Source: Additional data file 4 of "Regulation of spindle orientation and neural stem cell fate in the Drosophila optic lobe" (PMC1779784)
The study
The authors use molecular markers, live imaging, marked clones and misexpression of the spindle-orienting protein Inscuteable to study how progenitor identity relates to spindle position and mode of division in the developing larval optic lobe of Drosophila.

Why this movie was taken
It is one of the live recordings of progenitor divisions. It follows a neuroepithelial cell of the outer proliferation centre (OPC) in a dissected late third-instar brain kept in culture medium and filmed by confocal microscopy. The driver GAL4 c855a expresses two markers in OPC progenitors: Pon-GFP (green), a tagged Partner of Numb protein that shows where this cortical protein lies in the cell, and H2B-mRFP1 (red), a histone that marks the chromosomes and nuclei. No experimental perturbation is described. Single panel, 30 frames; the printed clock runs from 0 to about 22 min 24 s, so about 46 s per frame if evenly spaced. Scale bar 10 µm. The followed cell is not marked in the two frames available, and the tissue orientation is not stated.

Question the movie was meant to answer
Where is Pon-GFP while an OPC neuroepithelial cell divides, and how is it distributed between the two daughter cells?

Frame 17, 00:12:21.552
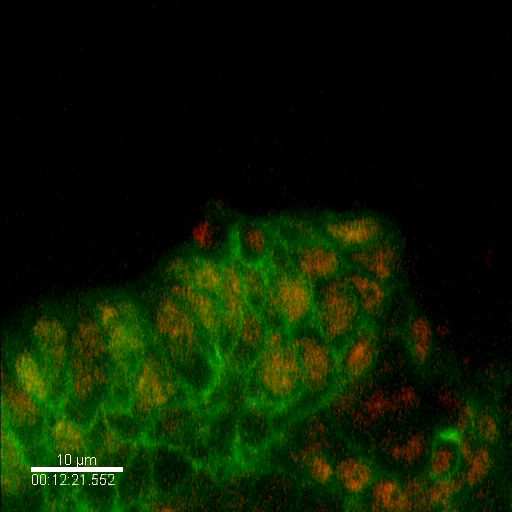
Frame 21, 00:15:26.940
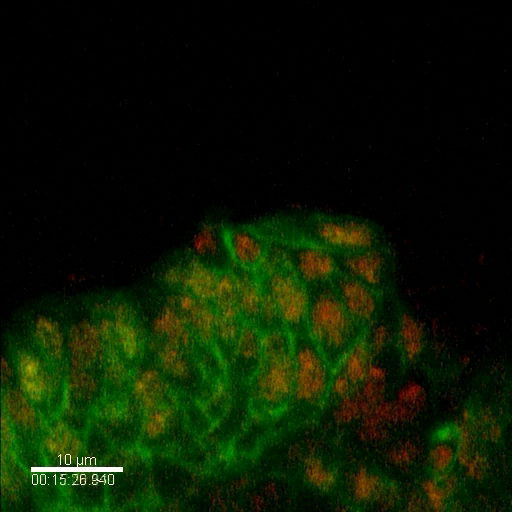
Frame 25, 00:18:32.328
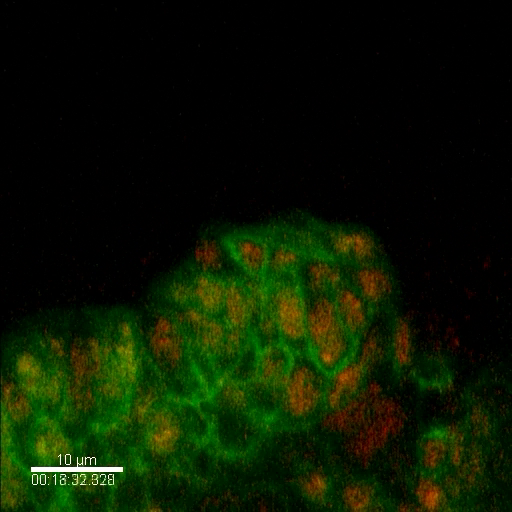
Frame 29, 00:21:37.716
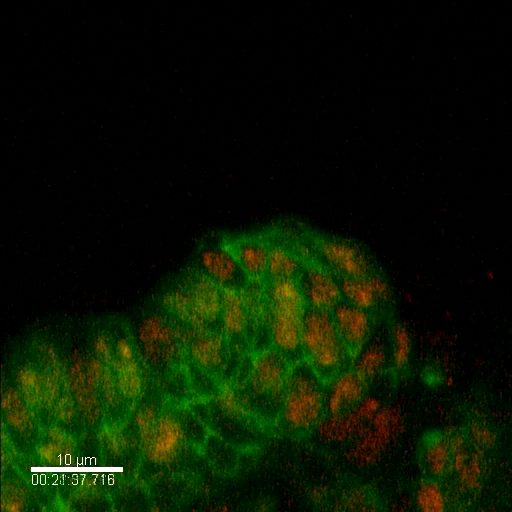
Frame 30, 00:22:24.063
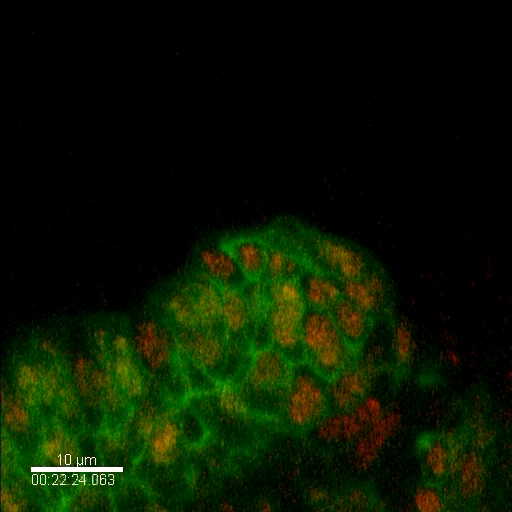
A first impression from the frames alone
A basal Pon domain ends up strongest at the apical end of the new daughter interface. Seen: Pon-GFP lies on the basal cortex in metaphase and anaphase. The furrow folds it outward from about frame 12. From about frame 19 the shared border is brightest at its apical end and stays so to the end. In the probable neuroblast division, a Pon-GFP cap also forms late, on the ganglion mother cell's side facing its sibling's former position. Inference: in both division modes, Pon may be carried or held at the last daughter contact, perhaps near the midbody, whatever the spindle axis. This would uncouple Pon's final site from the polarity axis that first placed it. Caveat: a labelled band overlies the inner daughter and touches the wedge, so some signal may belong to a neighbour.

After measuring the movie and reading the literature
Basal Pon-GFP gathers at the new sister border
In three of four filmed divisions of fly optic-lobe progenitors (one side-by-side epithelial division and two of three neuroblast divisions), a tagged protein first seen at the base of the dividing cell was later brightest where one new daughter faces its sister; why is untested.

The tests that would settle the cause are missing: these are single-plane movies with no midbody or membrane marker and no photoconversion, and I did not measure ordinary neighbour borders. One of three neuroblast divisions does not show the dominant cap. What follows is what the pixels do support.

In the epithelial division (n = 1) Pon-GFP forms a basal crescent, and the furrow folds it outward in frames 12-14. At frame 16 the sister border is brighter basally; at frame 18 it is nearly even; from frame 19 to 30 its apical part is brighter in 11 of 12 frames, with one tie. Around the inner daughter the maximum faces the sister in 12 of 12 frames, but by only about 1.03-1.5 fold, and nearly tied at the first and last of them. In frames 25-27 the peak sits nearer the middle of the border. The first reader's 'apical to the end' is therefore partly right.

An overlying labelled cell was a fair worry. At frames 20-23 the inner daughter's apical side is still dim (47-71) while the wedge is bright, so that cell does not explain the wedge then. After frame 26 it may add light. A probable focus change at frame 15 and a tilting border leave the geometric rival open: two membranes may simply look brighter than one.

Neuroblasts give the stronger evidence, in two of three. In Additional file 3 a ring brightest basally turns into a patch facing the neuroblast, and the ratio of that side to the basal side climbs from 0.54 to 1.55, with basal loss as well as gain. The neuroblast in the main movie goes from 0.65 to 1.82, then back near 1 by the end. In Additional file 2 the neuroblast-facing side fills in but never clearly exceeds the basal side.

I think Pon-GFP is held at, or recruited to, the new sister contact (about 0.45). Transport of the same molecules, a midbody anchor and a shared cause in the two division modes are untested.

The source paper uses Pon-GFP to score equal or unequal inheritance and, in the passages and Fig. 3 that I read, says nothing of its later place. The nearest result is PMC6138640: that contact in central-brain neuroblasts holds a midbody, septin, F-actin and PI(4,5)P2-reporter tubules. What remains new is Pon-GFP there. Overexpressed Pon can disturb PIP2-related proteins (PMC2516928), so endogenous Pon may differ. Six searches naming Pon or Numb found no report of Pon at this contact, which is limited coverage.

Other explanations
1) Two membranes pressed together, tilted or thickened at the border (about 0.3, highest for the epithelial case). For: contrast is below two-fold and the border tilts from frame 24. Against: S3 shows basal loss with sister-side gain; the epithelial border already existed with an even profile at frame 18. Control on neighbour borders not run. 2) Membrane of the overlying labelled cell (about 0.1 for frames 19-24, larger for 26-30). For: apical side of the inner daughter rises from 47 to 93 and the band joins the wedge. Against: wedge precedes that contact. 3) Focus drift or rotation (about 0.1). For: frame 15 dimming, inner nucleus x about 264 to 245. Against: the clear S3 case in another brain. 4) A Pon-GFP pool inside the GMC, between nucleus and contact, rather than cortex: not excluded for the broad S3 cap (about 0.05-0.1).

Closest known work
Nearest: PMC6138640 (opened): the larval neuroblast/GMC contact holds a midbody, septin 2, F-actin and PI(4,5)P2-reporter tubules formed around the midbody within 5 min of furrow closure. Same place; differs in no Pon at that contact in the passages read, central-brain neuroblasts, no epithelium. Left as new: Pon-GFP gathering there in 2 of 3 optic-lobe neuroblasts, and a similar sister-border maximum in one epithelial division. PMC8516416 (opened): the SOP daughter interface has its own apico-basal polarity with Par3 and Notch clusters; other proteins and cell type. PMC2516928 (opened): overexpressed Pon changes Skittles, and its localization domain changes PIP2 reporters, in mitotic SOPs; a warning on the reporter. PMC5821850 (opened): Numb/Pon condensates on the mitotic basal cortex. PMC5783611 (opened): Miranda's cortical cycle; cytoplasmic in normal neuroblast daughters. PMC11240559 (opened): SOP interface review. PMC6524966 (not opened; abstract only): Par cortical flows.

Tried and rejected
Saturation and repeated frames. The registration shifts in a check are near zero because the static scale bar and clock probably dominate, so they do not exclude tissue motion, which is visible. Overlying cell as sole cause: rejected for frames 20-23, not for 26-30. Unequal inheritance by the epithelial sisters (outer daughter's far side 6-34 from frame 12 on v inner's 67-93): not pursued, because one side faces empty medium and the other labelled cells. GMC tracking in the main movie jitters by several pixels, so its ratios are rough; S2 GMC positions were set by hand.

